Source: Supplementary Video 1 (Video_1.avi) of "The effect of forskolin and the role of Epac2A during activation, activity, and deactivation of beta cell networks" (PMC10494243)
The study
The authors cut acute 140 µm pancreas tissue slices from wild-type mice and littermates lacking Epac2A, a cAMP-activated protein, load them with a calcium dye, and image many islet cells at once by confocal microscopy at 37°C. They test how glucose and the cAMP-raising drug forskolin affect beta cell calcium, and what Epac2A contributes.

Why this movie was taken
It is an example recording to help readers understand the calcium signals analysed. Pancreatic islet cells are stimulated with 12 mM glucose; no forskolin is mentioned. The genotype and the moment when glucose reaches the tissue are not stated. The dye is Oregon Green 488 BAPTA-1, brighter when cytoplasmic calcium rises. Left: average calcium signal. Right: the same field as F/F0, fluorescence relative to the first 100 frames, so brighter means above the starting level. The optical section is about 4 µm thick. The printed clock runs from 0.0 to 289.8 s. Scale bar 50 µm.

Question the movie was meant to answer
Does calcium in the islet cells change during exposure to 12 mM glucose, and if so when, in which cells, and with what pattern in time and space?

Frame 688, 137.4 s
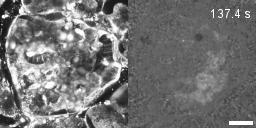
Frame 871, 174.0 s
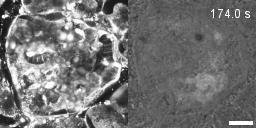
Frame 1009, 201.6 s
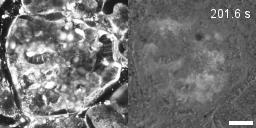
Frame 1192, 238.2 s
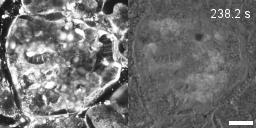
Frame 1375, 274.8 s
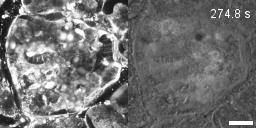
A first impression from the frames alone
A second, dimmer cell falls below its starting level and stays low as the islet activates, before the abrupt cell loss. Seen: a diffuse dark spot in F/F0 is clear at 132.6 s, perhaps faintly present at 124.2 s, and still there at 289.8 s. It is already visible when the other dark spot (the cell lost from 134.4 s) is not. It looks softer and weaker than that spot, and the patch beside it later bursts. The notes do not describe it. Known: mouse alpha cells lie mostly at the islet edge and high glucose can lower their calcium. Beta cells can also show a dip from ER calcium uptake before they activate. Inference: this may be a cell whose calcium falls while its beta neighbours rise. A fall this long fits suppression of an active alpha cell better than a transient ER dip. Dye loss, bleaching of a bright cell or a small focus shift are strong rivals.

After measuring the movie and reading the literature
One islet rim spot dims; cause unknown
While the islet's beta cells switch on in high glucose, one cell-sized spot just inside the rim loses over a quarter of its displayed signal in two stages and stays low; the movie cannot tell whether its calcium fell or it simply lost dye or focus, and it shows no earlier calcium spikes that would mark it as an active alpha cell.

First, what could not be done: the cell cannot be identified, its raw fluorescence is absent because the left panel is a still average, and axial movement cannot be tracked. The cause of the dimming is therefore untested. The one available sign of an active alpha cell, spiking before the fall, was looked for and not found.

What is seen is solid. One cell-sized area about 15 µm inside the islet edge starts sliding at about 35-50 s, earlier than the reader said, reaches 0.90 by 95-110 s, falls faster by about 0.09 around 116 s, then flattens towards 0.71 and never recovers. My first control used an ellipse that narrowly excluded the spot, so I repeated it with a drawn outline. At 122-134 s none of 163 islet discs is as dim, including none of 21 dim rim discs, and none shows as large a step. The other dark spot behaves differently: flat until 134 s, then most of its signal is lost in seconds.

Measurements against it being special: outside the islet, 8 of 96 discs had faded as far by 85-105 s and 3 of 96 by the end. The early slide could be ordinary fading; the step is what stands out.

Is it a calcium-suppressed alpha cell? For: the faster phase, 115.7 s (bootstrap 112.8-118.5), overlaps the main beta cluster's activation at 113-114 s. Against: a time this close to one of five events arises by chance 11% of the time, the cluster is about 160 µm away, the adjacent patch starts 28 s later, and the slide begins a minute too early. Noise before the fall is like quiet tissue, and 8% spikes would always have been seen. A steady, spike-free calcium level remains possible. Late ripples are in phase with the beta waves, so they do not suggest inhibition.

Non-calcium causes also have difficulties. Sideways drift predicts under 0.5%, plain bleaching does not match the rim controls, and a smooth delayed leak fits clearly worse than ramp plus step. Uneven dye loss and focus change survive; texture across the left side changes steadily. I give dye loss or focus about 50%, non-beta suppression 20%, and a beta cell showing only the initial calcium fall 17%.

The paper excludes high-glucose-inactive and movement-distorted traces, and no figure or supplement page plots such a cell. Earlier slice work with the same glucose step already reports rare silenced cells and many silent, possibly damaged ones. One unidentified spot without a repeat adds little.

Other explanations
1. Real calcium fall in a non-beta cell, such as an alpha cell, as beta cells activate: about 20%. For: just inside the rim; locally specific, 0 of 163 matching discs; faster fall at 115.7 s (112.8-118.5) overlaps main-cluster activation at 113-114 s; low plateau. Against: no spikes in the first 100 s; slow fall starts at about 35-50 s, about a minute before the main cluster; that cluster is about 160 µm away and the adjacent patch starts 28 s later; by chance an event time falls this close to one of five events in 11% of cases, so timing is weak. A tonic level without spikes is not excluded.
2. Real calcium fall in a beta cell (glucose-driven pumping or ER uptake) that never activates: about 17%. For: gradual start near the first responder's activation (43.8 s); an initial decrease in beta cells is in print. Against: the published dip precedes a rise, none occurs; the adjacent patch only reaches 0.985 before its burst.
3. Plain photobleaching or display offset: about 5%. For: dim tissue outside the islet fades as much by the end (3 of 96). Against: dim rim median 0.953 at 122-134 s, 0 of 21 match, and bleaching gives no step.
4. In-plane drift or neighbour halo: about 3% (drift prediction; the fall precedes the neighbour's burst by over a minute).
Unassigned about 5%.
Late wiggles are in phase with beta waves (r 0.4-0.7, slope about 0.2): out-of-focus light or weak coupling, against wave-by-wave inhibition.

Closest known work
Nearest: PMC3554663 (opened, passages): same slice method, 6 to 12 mM glucose. Type 5 cells (6 cells, 3%) oscillate in 6 mM and slow or stop in 12 mM, read as alpha cells; many cells give no clear signal, some probably damaged. Same: a cell unlike beta cells at the glucose step. Differs: theirs oscillated first and reversed; ours never spikes and loses baseline. Left as new: only one unidentified spot's two-stage loss of signal.
PMC4539996 (opened, passages): 3 to 20 mM glucose; beta cells first decrease then rise, alpha cells with irregular peaks often inhibited. Differs: identified cells, submembrane imaging, larger step.
PMC3471958 (opened, passages): alpha-cell calcium activity not reduced by glucose; weakens a simple alpha reading.
PMC7322681 (opened, passages): 1 to 6 mM glucose reduces alpha oscillations; about 60% stay active at 6 mM at very low frequency.
Searches for dye loss in slices and the initial beta dip gave no matching single-cell report in the titles and openings shown.

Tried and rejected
Raw-fluorescence comparison: impossible, left panel static. First interior control: flawed, its ellipse just excluded the spot; replaced by a check. In-plane drift: rejected (injected 0.3/0.2 px shift recovered as 0.31/0.18). General bleaching alone: rejected inside the islet. Single exponential starting at 0 and delayed exponential leak: both fit worse than ramp plus step. Earlier spiking: not found, though 8% injected spikes are always recovered. Anti-phase with beta waves: rejected, correlation positive. Pixel-noise change as a dye-loss test: uninformative. Axial shift: not testable from one plane.

